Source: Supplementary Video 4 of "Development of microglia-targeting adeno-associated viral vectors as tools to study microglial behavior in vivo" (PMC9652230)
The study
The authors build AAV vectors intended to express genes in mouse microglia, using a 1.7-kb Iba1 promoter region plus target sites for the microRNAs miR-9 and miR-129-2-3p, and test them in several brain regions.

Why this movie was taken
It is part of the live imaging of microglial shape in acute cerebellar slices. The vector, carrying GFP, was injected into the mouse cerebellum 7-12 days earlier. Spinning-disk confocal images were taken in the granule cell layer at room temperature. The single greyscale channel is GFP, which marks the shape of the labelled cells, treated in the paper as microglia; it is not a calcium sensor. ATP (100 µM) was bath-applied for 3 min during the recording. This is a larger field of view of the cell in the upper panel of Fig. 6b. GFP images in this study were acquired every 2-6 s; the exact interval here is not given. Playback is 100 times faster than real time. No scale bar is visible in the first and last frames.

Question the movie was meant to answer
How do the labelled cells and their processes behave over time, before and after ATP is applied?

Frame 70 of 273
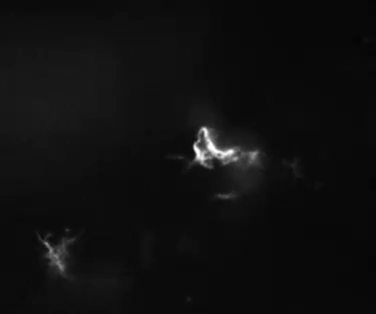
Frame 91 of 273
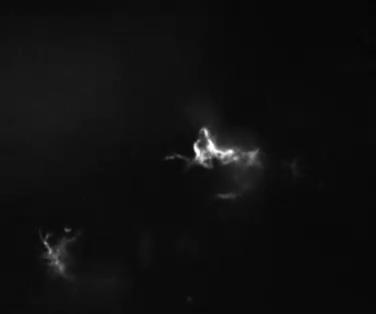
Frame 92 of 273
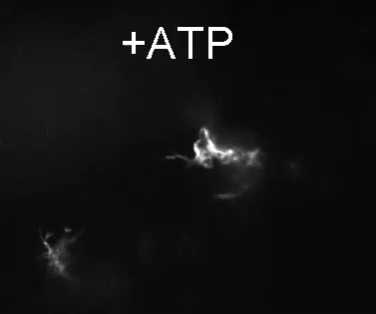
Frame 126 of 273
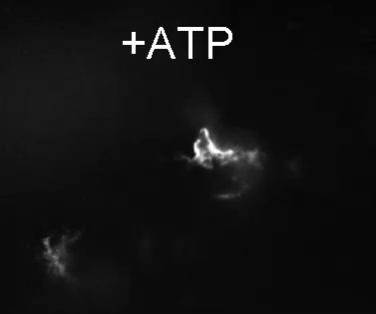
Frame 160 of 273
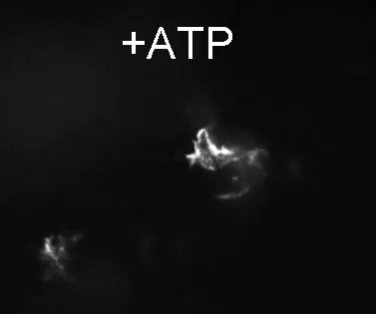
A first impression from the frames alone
The two main endings of one cell seem to take turns enlarging. Seen: the upper knob and veil enlarge first (about frames 47-63), then the side probe becomes prominent (78-102). After a quiet spell the side ending forms a star-shaped ruffle (148-171). The upper process then extends and spreads while the side ending compacts to a wedge (about 203-244). As the upper sheets fold away, the side knob brightens and spreads a veil (257-273). The sequence starts before the ATP label and seems to become larger after it. Inference: the branches may compete for a limited pool of membrane, branched-actin regulators or tension, so ATP could amplify an existing seesaw rather than start a new behaviour. Only a few turns are visible and one optical section is imaged, so the pattern could be chance or focus.

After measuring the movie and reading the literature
Two arms of one microglial cell often oppose
In one microglial cell, one arm tip tended to shrink while the other grew, but the two also grew together for a while during ATP, the gains and losses did not match, and no other cell examined showed repeated turn-taking.

The claim is that two endings of one cerebellar microglial cell take turns enlarging because they share something limited, and that ATP amplifies this. The cause cannot be tested from one optical plane with one cytoplasmic marker, and repetition in other cells came out negative.

What is seen in this one cell is partly as described. The upper knob peaks near frame 54. A thin side probe is longest at frame 102, during early ATP. A side ruffle peaks near 167 and 192. The upper process then enlarges strongly to about 237, while the side ending shrinks to a low near 240 and afterwards spreads again. With a split that keeps the knob and leaves a gap, the endings changed in opposite directions in 6 of 7 intervals, although I chose the intervals after seeing the traces. The trend-removed correlation is -0.51 to -0.66 in three layouts (p 0.0003 to 0.02). This is stronger than chance for this cell.

Three results speak against the proposed explanation. Without trend removal the endings are not opposed (+0.44 to +0.60). Early in ATP, at frames 117-148, both grow in that split, and the raw opposition is strongest before ATP, not after it, although touching boxes show strongly opposed rates after ATP (-0.90). The amounts do not match: from frame 171 to 244 the upper ending gains about 57,000 grey units and the side ending loses 6,000 to 9,000. So a simple swap between them is excluded, while a shared regulator is not.

Other cells give mixed but mostly negative evidence. In Video 5, within-cell pairs average +0.13, and an artificial seesaw was detectable. One of its endings grew with its sisters, then opposed all four after frame 225 (-0.28 to -0.90), a single switch. In Video 1 one arm shrank as another brightened (-0.47), but faster changes went together (+0.62). In Video 3 three pairs lean negative without significance. The neighbouring cell in this movie shows no opposition after trend removal. Video 8 was too noisy to use.

Focus references do not remove the opposition, yet single sheets leaving the plane remain possible. I favour largely independent episodes (50%) over weak coupling (30%).

The paper shows this cell in Fig. 6b and reports delayed ATP-induced motility, without comparing endings. The nearest work opened, PMC13296839, reports growth toward ATP with retraction on the far side. What is left as new is repeated opposition in one cell, before ATP and without a local source. That is a lead needing whole-cell volumes in many cells.

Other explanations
1. Weak real coupling (one enlarging ending inhibits the other). About 30%. For: the against-list above; Video 5 lower-right ending versus four sister endings after f225: -0.73, -0.28, -0.90, -0.90; Video 3 central cell, all three pairs negative (-0.25, -0.44, -0.46) but none significant (p 0.19-0.31); Video 1 left versus lower arm raw -0.47, p=0.03. Against: those Video 5 pairs were +0.94, +0.89, +0.38, +0.93 before f225; Video 1 is +0.62 after trend removal; nothing repeated.
2. Movement in depth or tilt. About 12%. For: only one plane; some reference patches follow the upper ending (far-right piece +0.50, haze -0.50), in-plane total not constant. Against: regressing out reference patches barely changes the opposition (-0.57 to -0.64 with intensities, -0.52 with sharpness added). Individual sheets leaving the plane are not excluded.
3. Material crossing between boxes. About 5% as sole cause: touching -0.79, knob-kept gap -0.51 to -0.66.
4. Zero-sum swap between the two endings. About 3%: sizes do not match. Supply from the body is possible (body GFP -22.4k, f117-244) but bleaching and focus are not separated.

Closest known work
PMC13296839 (passages opened), nearest: in brain slices, microglia near an ATP pipette extend near processes while far processes retract on a similar timescale; membrane redistribution is proposed. Same: ATP, growth and retraction within one cell. Differs: a directed local source and one response. Left as new here: repeated opposition of two endings, beginning before ATP, in one cell only.
PMC9674339 (passages opened): zebrafish microglia select one branch at a time for engulfment, linked to the centrosome. Differs: concerns engulfment, not ending size.
PMC7465517 (passages opened): one pseudopod inhibits a second 3.5-fold; left/right alternation. Differs: crawling cells.
PMC4900667 (abstract only): membrane tension limits secondary fronts in neutrophils.
PMC3911915 (abstract only): competing neurite branches.

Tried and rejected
Gap boxes that began above the knob were set aside as poor tests: they miss the pre-ATP upper ending (f54-102 change only -120 with the 16-px gap), so their weaker values (-0.57, -0.45) understate the effect. Box dependence that remains: with side x<188 the f117-148 interval is opposed (+2.7k, -1.4k) rather than shared. A cited loss of about 200 units for f117-244 hid later side losses, because the side ending first rose; intervals are now given. Lag search: strongest at zero lag; the positive peak near 50-60 frames rests on about two cycles. Drift: streak and body star <=0.6 px; the lower-left trunk, which changes shape, gave up to 1.6 px. Cell membership in Videos 2 and 3 was assigned by eye: Video 2 within +0.09 (5 pairs), between -0.02; Video 3 within -0.14 (7 pairs), between -0.04, each with 14% below -0.5. ATP amplification: 1 cell and no vehicle control, not testable.

